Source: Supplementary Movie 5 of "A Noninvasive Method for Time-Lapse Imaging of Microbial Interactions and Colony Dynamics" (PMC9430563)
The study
The authors present BacLive, a noninvasive way to film bacterial colonies in 3D by confocal microscopy through the agar, with an ImageJ macro that crops the stacks to follow the agar surface as the medium shrinks.

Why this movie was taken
It is an example of following two subpopulations in one growing biofilm. Bacillus subtilis NCIB3610 carries two promoter reporters: PtasA-mCherry (red; TasA is an extracellular matrix protein) and PmotA-YFP (yellow; motA is needed for flagellar motor rotation). The colony grows on MSgg agar at 28°C, after 6 h of incubation before imaging. One region of the colony is shown in a single panel as a 3D rendering: the smooth surfaces are computed from fluorescence, not a direct view of cells, and cells expressing neither reporter would not appear in these colours. The box and grid are a software frame. The printed clock runs from 0 to about 23 h; the frame interval is not stated for this movie, and it is unsure whether both colours are shown throughout or in separate passes. Scale bar 20 µm.

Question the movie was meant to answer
Where and when are the two reporters expressed in this region, and how does the shape of each population change over time?

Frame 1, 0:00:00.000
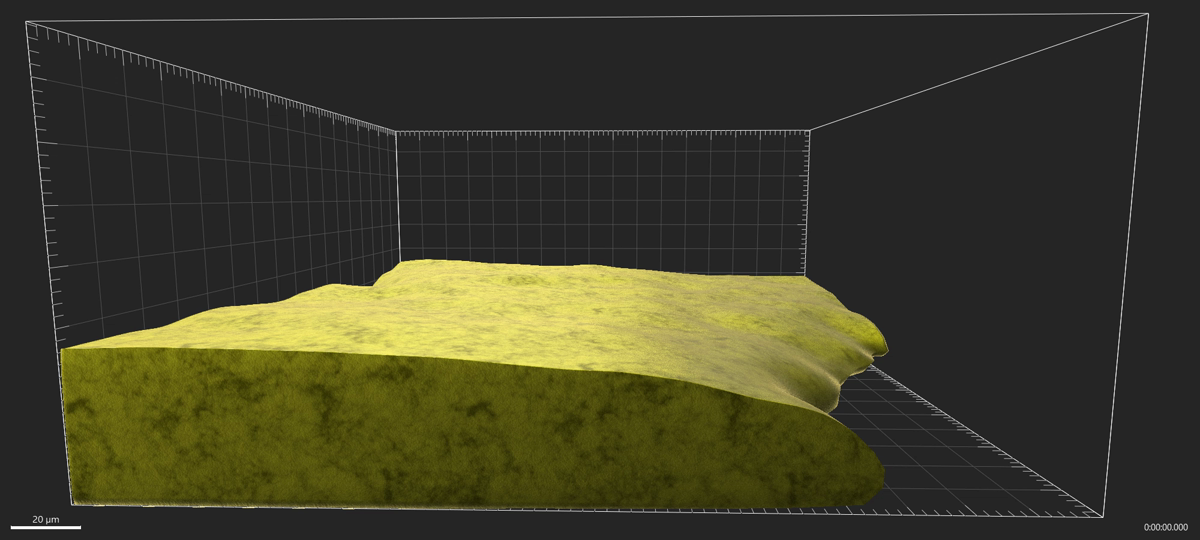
The system is a young *Bacillus subtilis* biofilm in which genetically identical cells divide labour. Other work shows that motile cells use the sigma factor SigD to express motA, whose product is part of the stator that turns the flagellum. Matrix producers instead make exopolysaccharide and TasA, the fibre protein that helps bind cells together. SinR represses the tasA operon; when starvation and surface signals activate Spo0A, SinI relieves that repression, and SlrR with SinR shuts down motility genes. MSgg medium favours this switch, so the two promoter reporters ask where and when each programme runs as the colony grows.

At the start, after 6 h of incubation, the motility programme dominates what can be seen: the PmotA-YFP population forms one continuous mass, probably tens of micrometres and so many cells thick, ending in a rounded, lobed margin. That margin is the limit of detectable reporter rather than the colony's edge: the authors' companion rendering of what appears to be the same volume, described as a region where wrinkles form, draws cells with neither reporter above the motile mass. No PtasA-mCherry population is visible here, which fits matrix genes still being mostly repressed. The companion's mCherry surface, apparently set more sensitively, already shows small patches on the upper side of the motile mass, so a few matrix producers are probably present but below threshold here. Promoter activity also does not show that cells are swimming; packed this densely, they may hardly move. The flat sides are limits of the imaged volume.

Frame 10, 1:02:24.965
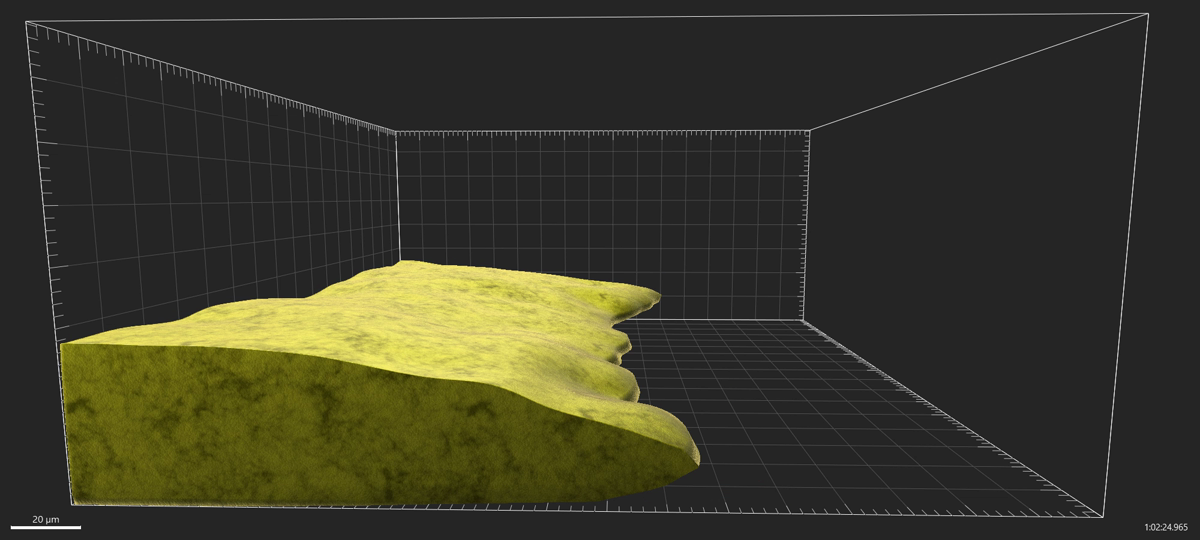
The PmotA-YFP population loses ground at its margin rather than expanding. Over about an hour, its edge withdraws by roughly 55 µm at the near side, in two nearly equal steps because volumes come only about every 30 minutes, and breaks into several deeper lobes, while the interior keeps nearly the same height. This uneven loss argues against a simple sideways shift of the whole mass.

The retreat is of detectable motA expression, not of the colony: the companion rendering still draws cells with neither reporter across the ground that YFP leaves. Motility shutdown probably contributes, but YFP is usually stable and fades mainly by dilution as cells divide, so a retreat this fast suggests that dim marginal cells are crossing the surface threshold, or are moving or being displaced. Bleaching or residual agar drift could also shift that limit.

A tiny PtasA-mCherry patch is detectable at the far margin in a single volume, around 0:35, and is gone in the next. The more sensitive mCherry surface of the companion rendering keeps patches on the upper side of the motile mass in both volumes, so this patch is probably the peak of a dim population briefly crossing threshold. Both reporters therefore occur close together, but nothing shows matrix producers replacing motile cells.

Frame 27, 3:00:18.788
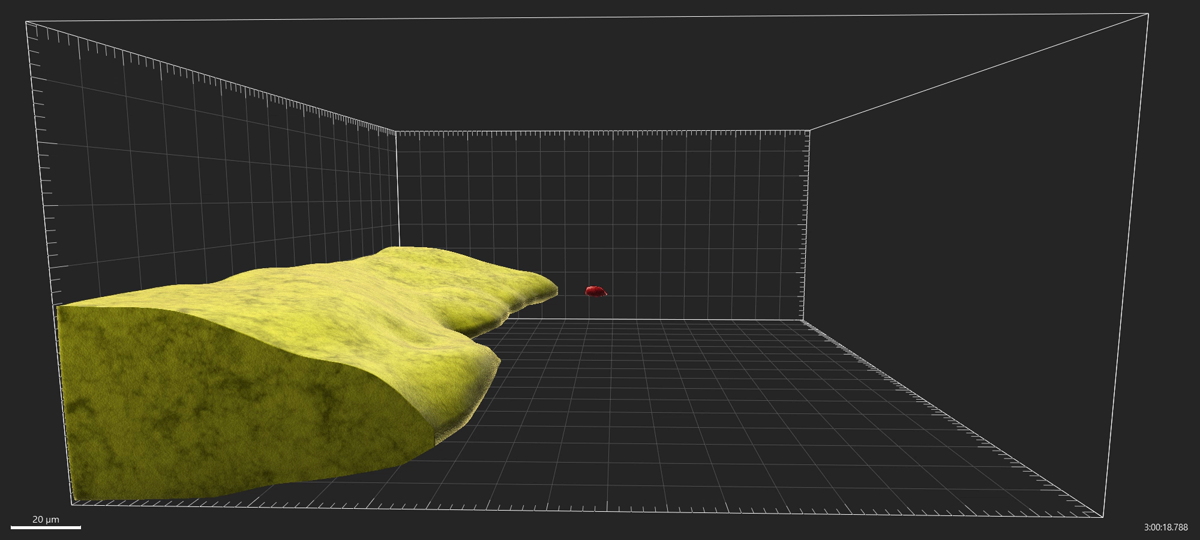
The PmotA-YFP population keeps narrowing. Its edge withdraws by roughly a fifth of the imaged width at both the near and far sides in half-hour steps, while its upper side over the interior rises by about a fifth and the small lobes merge into broader ones. Motility expression, or the cells carrying it, may therefore be concentrating in the interior, with growth and stacking adding height. However, the underside lifts off the floor toward the margin and the rest is cut by the bottom of the imaged volume, so an upward shift could account for part of the apparent thickening. Marginal cells that have stopped making YFP probably dilute it below the surface threshold. Because both sides retreat by similar amounts, bulk displacement or drift is harder to exclude than I suggested earlier.

A PtasA-mCherry patch becomes detectable in the 2:33 volume beyond the far tip and is clearly larger at 3:00, so a small cluster is probably accumulating reporter above threshold. It sits apart from the YFP mass, with cells expressing neither reporter drawn around it in the companion rendering, which confirms that the colony extends past the YFP edge. That rendering also keeps dim mCherry patches on top of the motile mass. These surfaces alone cannot show that motile cells there converted to matrix producers.

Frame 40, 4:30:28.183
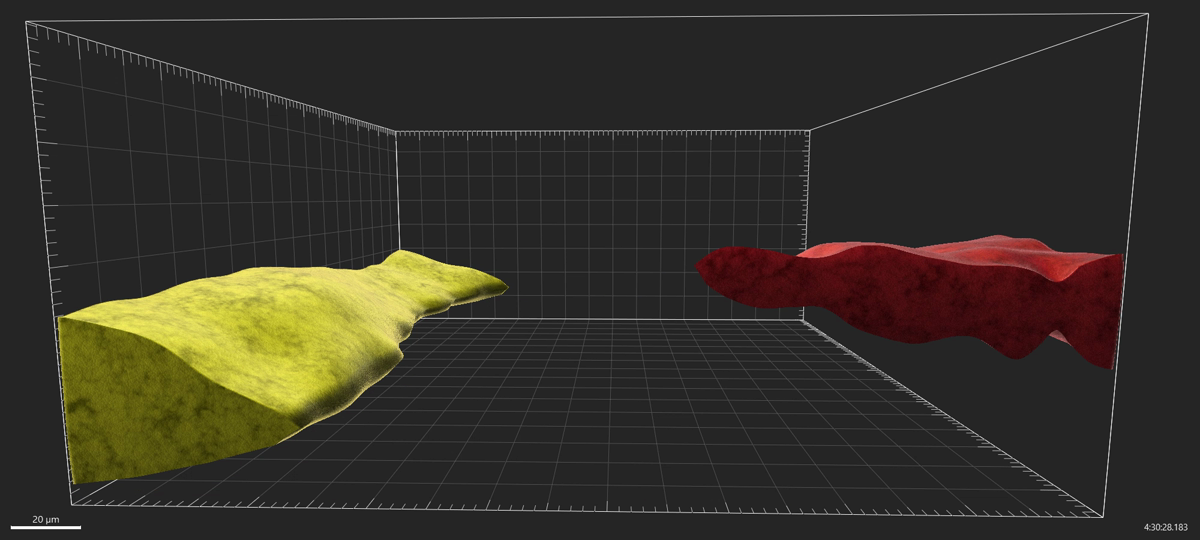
The matrix programme is now detectable across a broad territory opposite the motile population. The PtasA-mCherry population appears at the near corner by 3:42 and spans roughly 40% of the near face by 4:30. Its edge covers on the order of 100 µm in about an hour, too fast for growth of a few founders. Many cells already there were probably accumulating mCherry after SinR repression eased and crossed threshold nearly together; inward movement of cells or drift could contribute. In the companion rendering, the upper boundary of the region's non-expressing cells begins to rise in a step on this side, so the layer there is probably also thickening or moving in.

The PmotA-YFP population keeps retreating and now thins on its near face, so the earlier gain in height has not continued. Because mCherry advances much farther than YFP retreats, a rigid shift cannot explain both. A wide gap remains between the bright populations, but the companion's more sensitive surface shows dim mCherry clusters on top of the motile mass, so their separation depends partly on threshold. Neither rendering shows motile cells converting.

My earlier reading of the far mCherry patch as a growing cluster looks wrong, since it has vanished by 3:42, and calling the YFP side the colony "interior" was an assumption.

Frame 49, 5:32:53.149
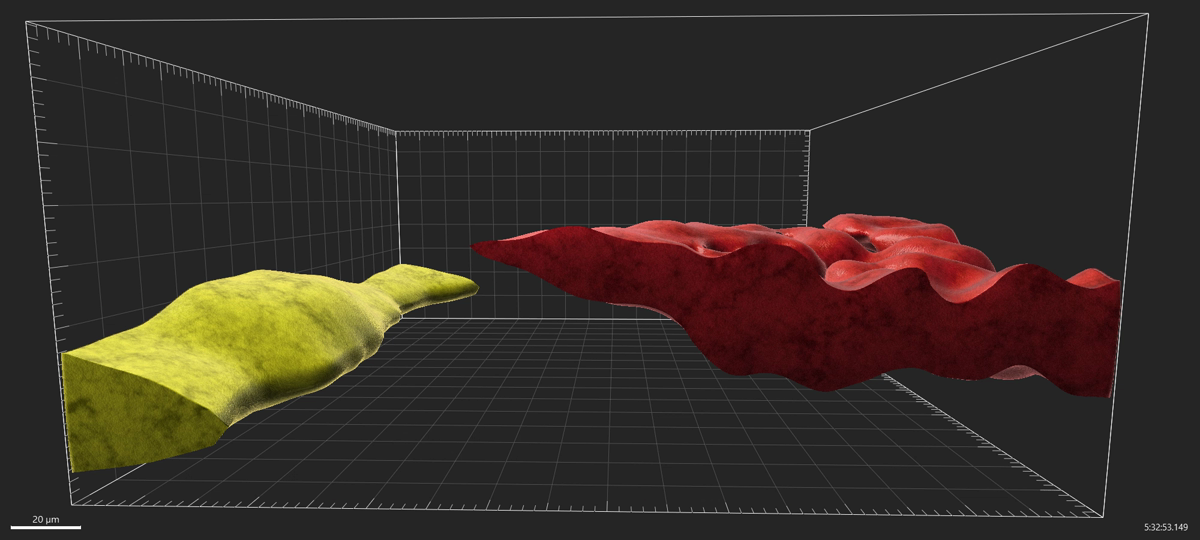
The matrix programme is spreading and deepening: the PtasA-mCherry population roughly doubles in thickness in places. Its leading edge advances about 15 µm toward the motile side by 5:05, then about 50 µm in the next half hour. That late burst comes as a thin upper wedge with no detectable reporter beneath it. In the companion rendering, the upper boundary of the non-expressing cells steps up steeply on this side, and mCherry lies just inside that step as it advances. A thicker lobe of biofilm probably grows or slides across, carrying mCherry cells with it, although cells in an upper layer could also cross threshold before those below. Local starvation, oxygen or surface cues acting through Spo0A could set such an order. The newly uneven top may reflect patchy tasA expression or early wrinkling.

The PmotA-YFP population thins and narrows mainly at the near face, while its central mound keeps its height. That uneven loss suggests motility expression persists in a core rather than fading uniformly.

On the near face the gap shrinks by over a third, almost wholly through mCherry advance. The apparent near-contact with the far YFP tip is perspective. The bright populations remain apart, so direct conversion of motile cells is still unproven.

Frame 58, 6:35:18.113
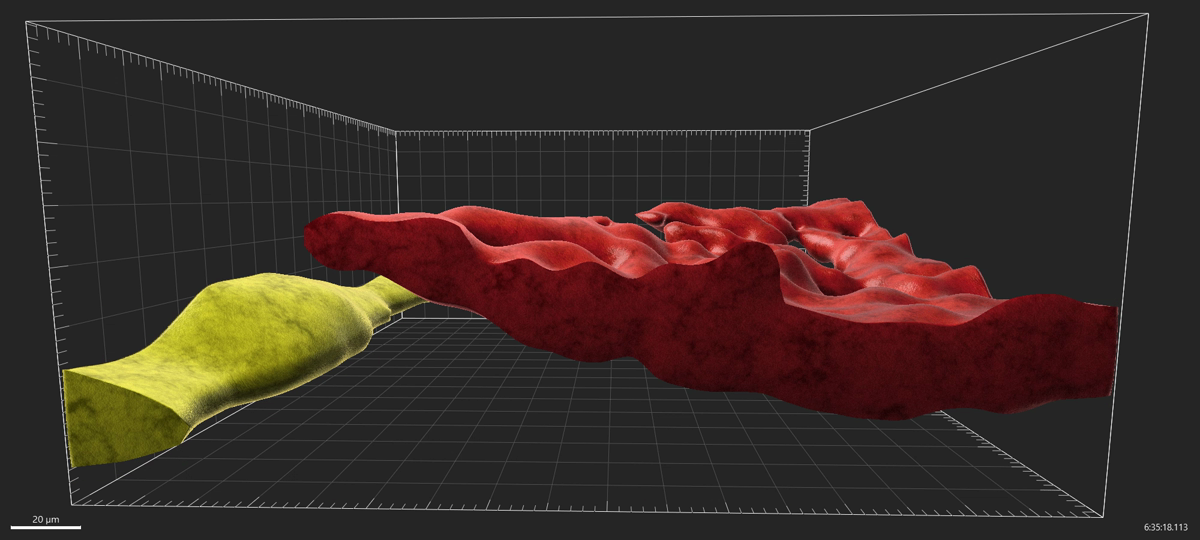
The matrix programme keeps advancing toward the motile population, high in the imaged volume first and lower down behind it. The PtasA-mCherry front moves about 45-50 µm in the hour at a fairly even pace. Its thin wedge becomes a blunt lobe, and the underside behind it fills downward. In the companion rendering, the step in the region's upper boundary becomes overhanging and moves along with the mCherry, so a spreading or folding sheet now explains the advance at least as well as upper cells crossing threshold first through oxygen or nutrient cues. What would drive such a sheet is open: matrix-driven osmotic spreading has been proposed for *B. subtilis*, but direct observation of NCIB 3610 colonies attributed expansion to division at the periphery rather than swelling [PMC9486643].

Farther back, the PtasA-mCherry layer gains ridges, troughs and gaps, so expression is probably patchy. The ridges do not stay in place, as expected if sideways sheet movement carries folds along.

The PmotA-YFP population thins and retreats about 10 µm at the near face while its mound persists. The near-face gap more than halves sideways, but mCherry lies well above YFP; their apparent overlap farther back is perspective, not mixing or conversion.

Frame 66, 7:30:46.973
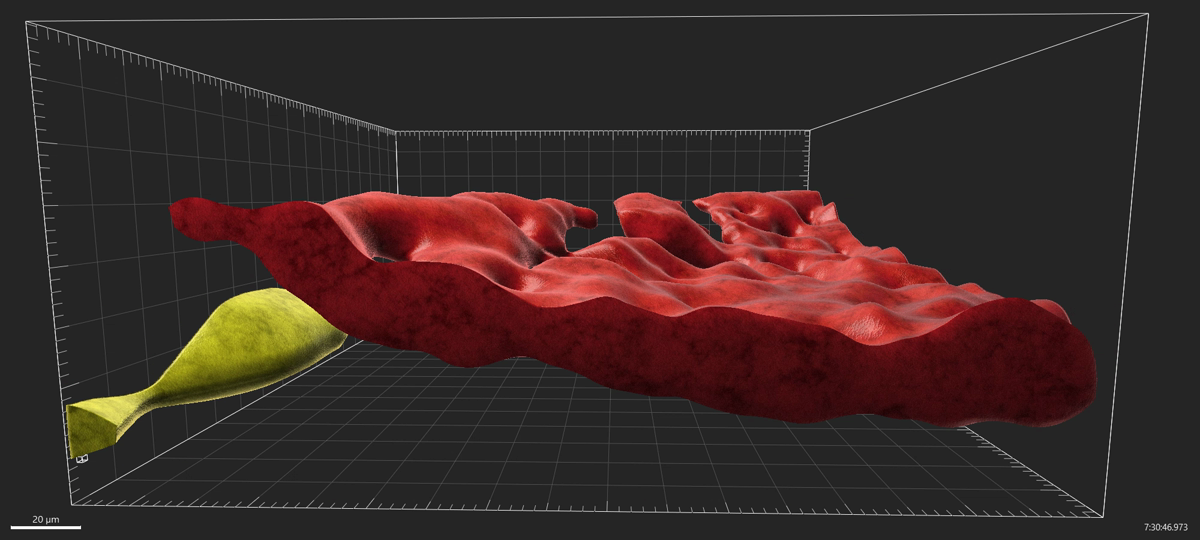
The matrix programme again advances high in the volume, but in steps. The PtasA-mCherry front stalls on the near face until about 7:03 while its leading lobe thickens downward. A thin upper finger then extends roughly 40-45 µm toward the motile side within one half-hour step. Near-face pause and burst could mean that patches of upper cells cross the reporter threshold nearly together. Yet the companion rendering shows the overhanging step in the region's upper boundary still advancing along its wall between 6:35 and 7:30, with mCherry just inside it, so the sheet as a whole did not stop; a moving, uneven front remains at least as likely. At the opposite end, the population draws slightly back from the imaging limit, too little for a rigid shift to explain the advance. Farther back, the layer's gaps change, so expression probably remains patchy.

The PmotA-YFP population shrinks most at its near end, where the cut section loses well over half its area and a narrow neck separates it from the mound. The mound itself now lowers slightly, so the core I described as persisting is no longer fully stable. Motility shutdown with YFP dilution, or displacement, could contribute. Near-face mCherry still lies well above YFP, so conversion remains unproven.

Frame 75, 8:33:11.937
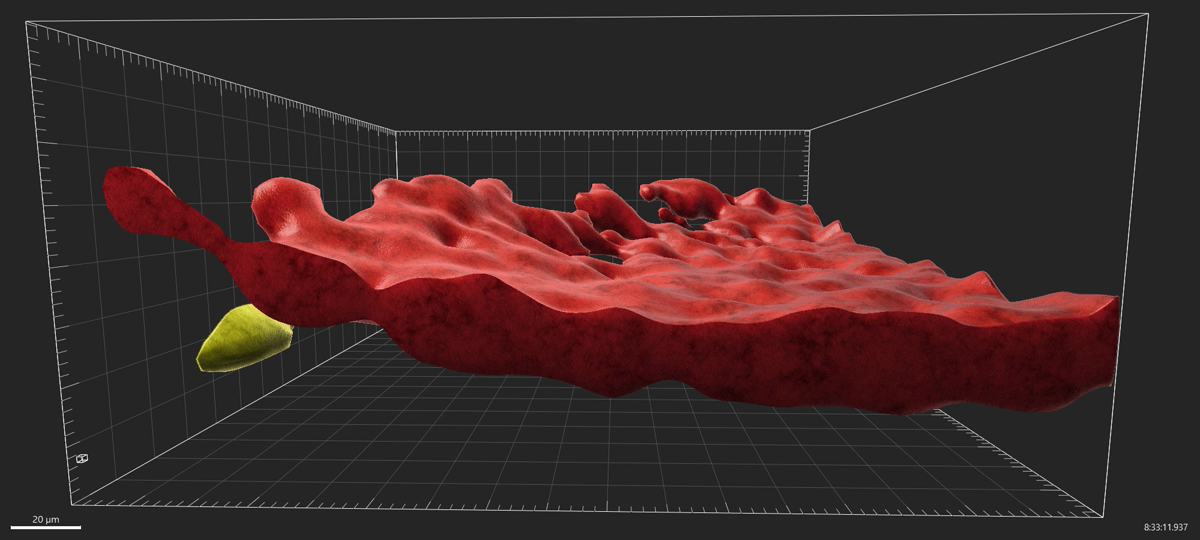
The motile population is collapsing into a small remnant. The PmotA-YFP neck breaks by 8:05, leaving a sliver at the near end that is gone by 8:33, and the separated mound loses well over half its visible size. Cells that have stopped making YFP are probably diluting it below threshold, most quickly where the population was thinnest. Displacement past the side limit, against which the mound lies, could contribute.

The PtasA-mCherry front reverses before advancing: its near finger disappears by 8:05, a withdrawal of about 30 µm, then a thicker, higher one reaches roughly 45 µm outward by 8:33, with a second lobe behind it. Because mCherry is normally stable, such a rapid loss weakens my reading of the earlier finger as cells lastingly crossing threshold; near-threshold signal, cell movement or drift is likely involved. The opposite end extends only slightly, so rigid shift alone is insufficient.

The new finger overhangs the former YFP end from tens of micrometres above, so conversion there remains unproven.

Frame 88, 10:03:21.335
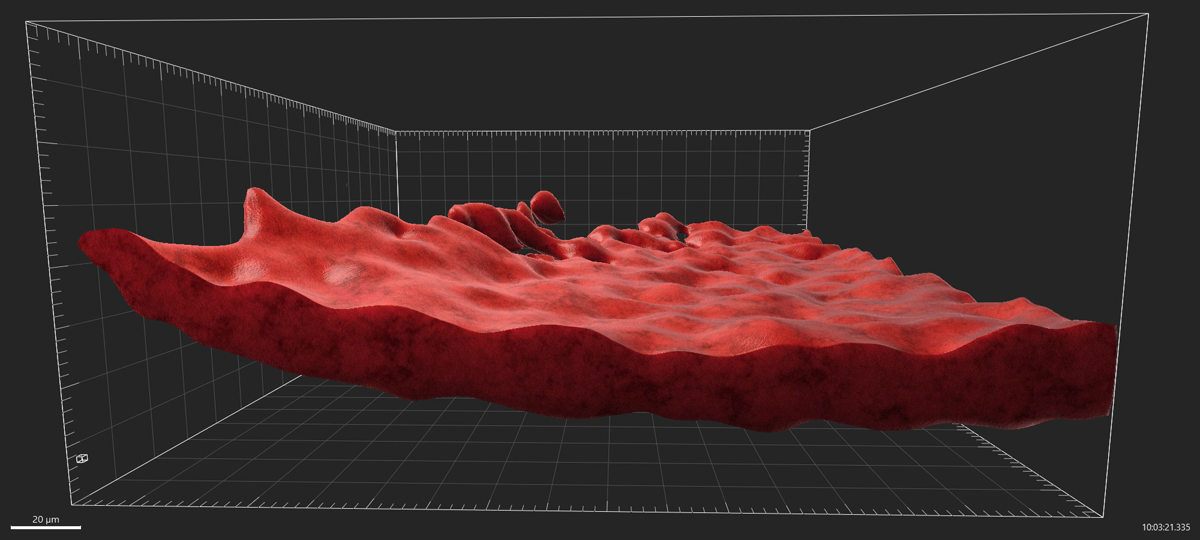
The motile population is lost from view. The PmotA-YFP mound shrinks to a speck by 9:35, drawing in from both sides around nearly the same place, and is gone at 10:03. This weakens my suggestion of displacement past the side limit and fits YFP falling below threshold, probably through dilution after motA shutdown. The PtasA-mCherry layer now reaches across that line of sight, but the companion rendering from the opposite side shows no YFP either, so no detectable speck is hidden; cells with neither reporter are drawn where the motile mass stood. Bleaching alone is an unlikely cause, since at the same clock time the authors' movie of a colony leading edge still shows many PmotA-YFP cells.

The PtasA-mCherry population consolidates rather than simply advancing. Its overhanging finger is gone by 9:00, then the front reaches out again as a broad wedge with its underside filled in. Renewed downward filling fits deeper cells accumulating mCherry later, but the layer also sits lower, so settling or a correction in the surface-tracked volume could contribute. Rear gaps persist, so tasA expression is still patchy, and conversion of the former motile cells remains unproven.

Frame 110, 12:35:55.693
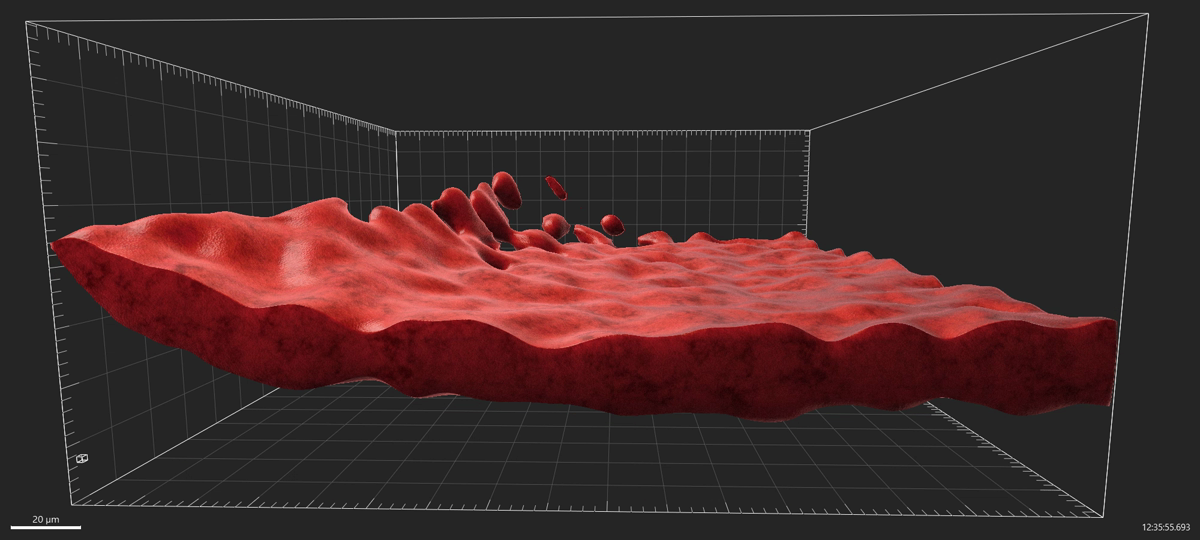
The matrix programme now occupies almost the whole imaged near face, and its rapid spread gives way to infilling and reshaping as the biofilm begins to fold. The PtasA-mCherry front gains only about 10 µm and meets the imaging limit by about 11:05, so any further advance cannot be followed. Between 10:31 and 12:01 the relief of the near-face layer shifts roughly 15-20 µm toward the former motile side, so sheet movement, or drift, now accounts for much of the change. Behind the front, the bay between the leading lobe and a sharp peak fills in, and the peak lowers into a broad ridge; cells crossing threshold could add to this. The companion rendering suggests where the sheet is going: the region's upper boundary rises into crests around a deepening furrow on that side, with the ridged mCherry margin against its wall, probably an early wrinkle.

The near-face layer does not thicken. By 12:35 its end at the limit tapers to an upper edge, which weakens steady filling from above there. The opposite end briefly rounds off, then returns, so threshold fluctuation or drift still affects the margins.

Farther back, a gap opens near 11:33 and becomes a notch, while one detached patch becomes several. Expression there remains patchy, with cells below threshold possibly lying between patches. No PmotA-YFP is visible, consistent with lasting motility shutdown.

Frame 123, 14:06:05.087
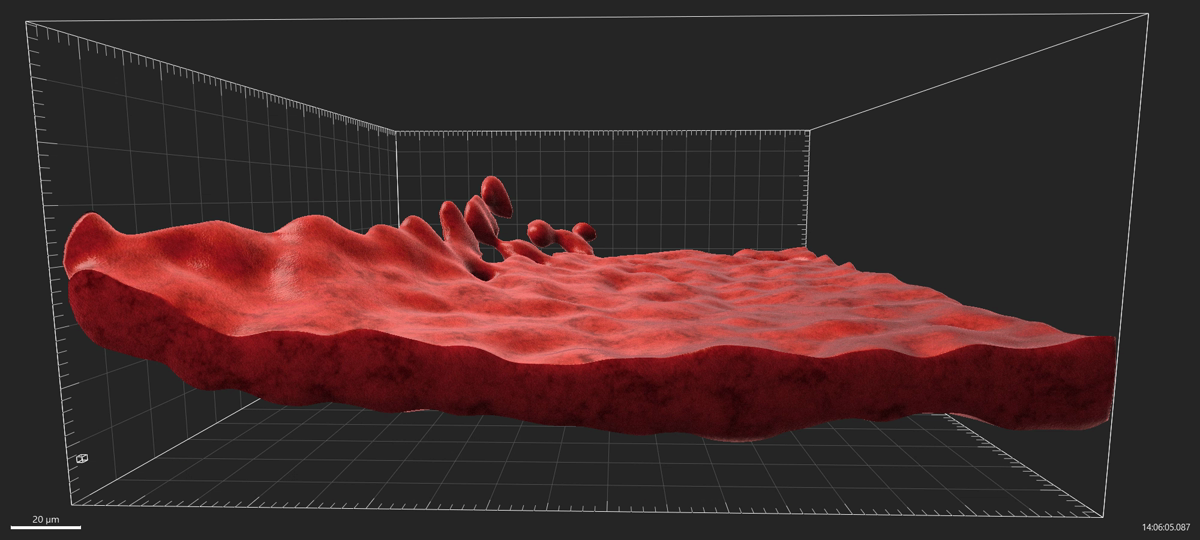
The matrix programme fills in at the leading end, which had reached the imaging limit, while the rest of the layer thins only slightly. By 13:03 the tapered PtasA-mCherry edge is blunter. By 13:38 its underside has filled to a face roughly 20 µm thick, with a hump rising behind it that persists at 14:06. Deeper cells may be accumulating mCherry after those above. Sideways movement of a thicker part of the layer could do the same, and is supported by a further shift of the near-face relief and rear ridges toward the former motile side, by about 5-7 µm on the near face. That shift is slower than before. In the companion rendering the crests of the wrinkle on that side continue to rise, so the sheet is probably being drawn or pushed into the fold.

The layer ends about 5 µm lower, but it moves in a regular pattern of slow rises and abrupt drops every two or three volumes without changing shape, which looks like correction of the surface-tracked volume rather than settling of the biofilm.

At the rear, one detached patch lengthens and then disappears by 13:38, while others remain, so near-threshold expression is still patchy. No PmotA-YFP reappears.

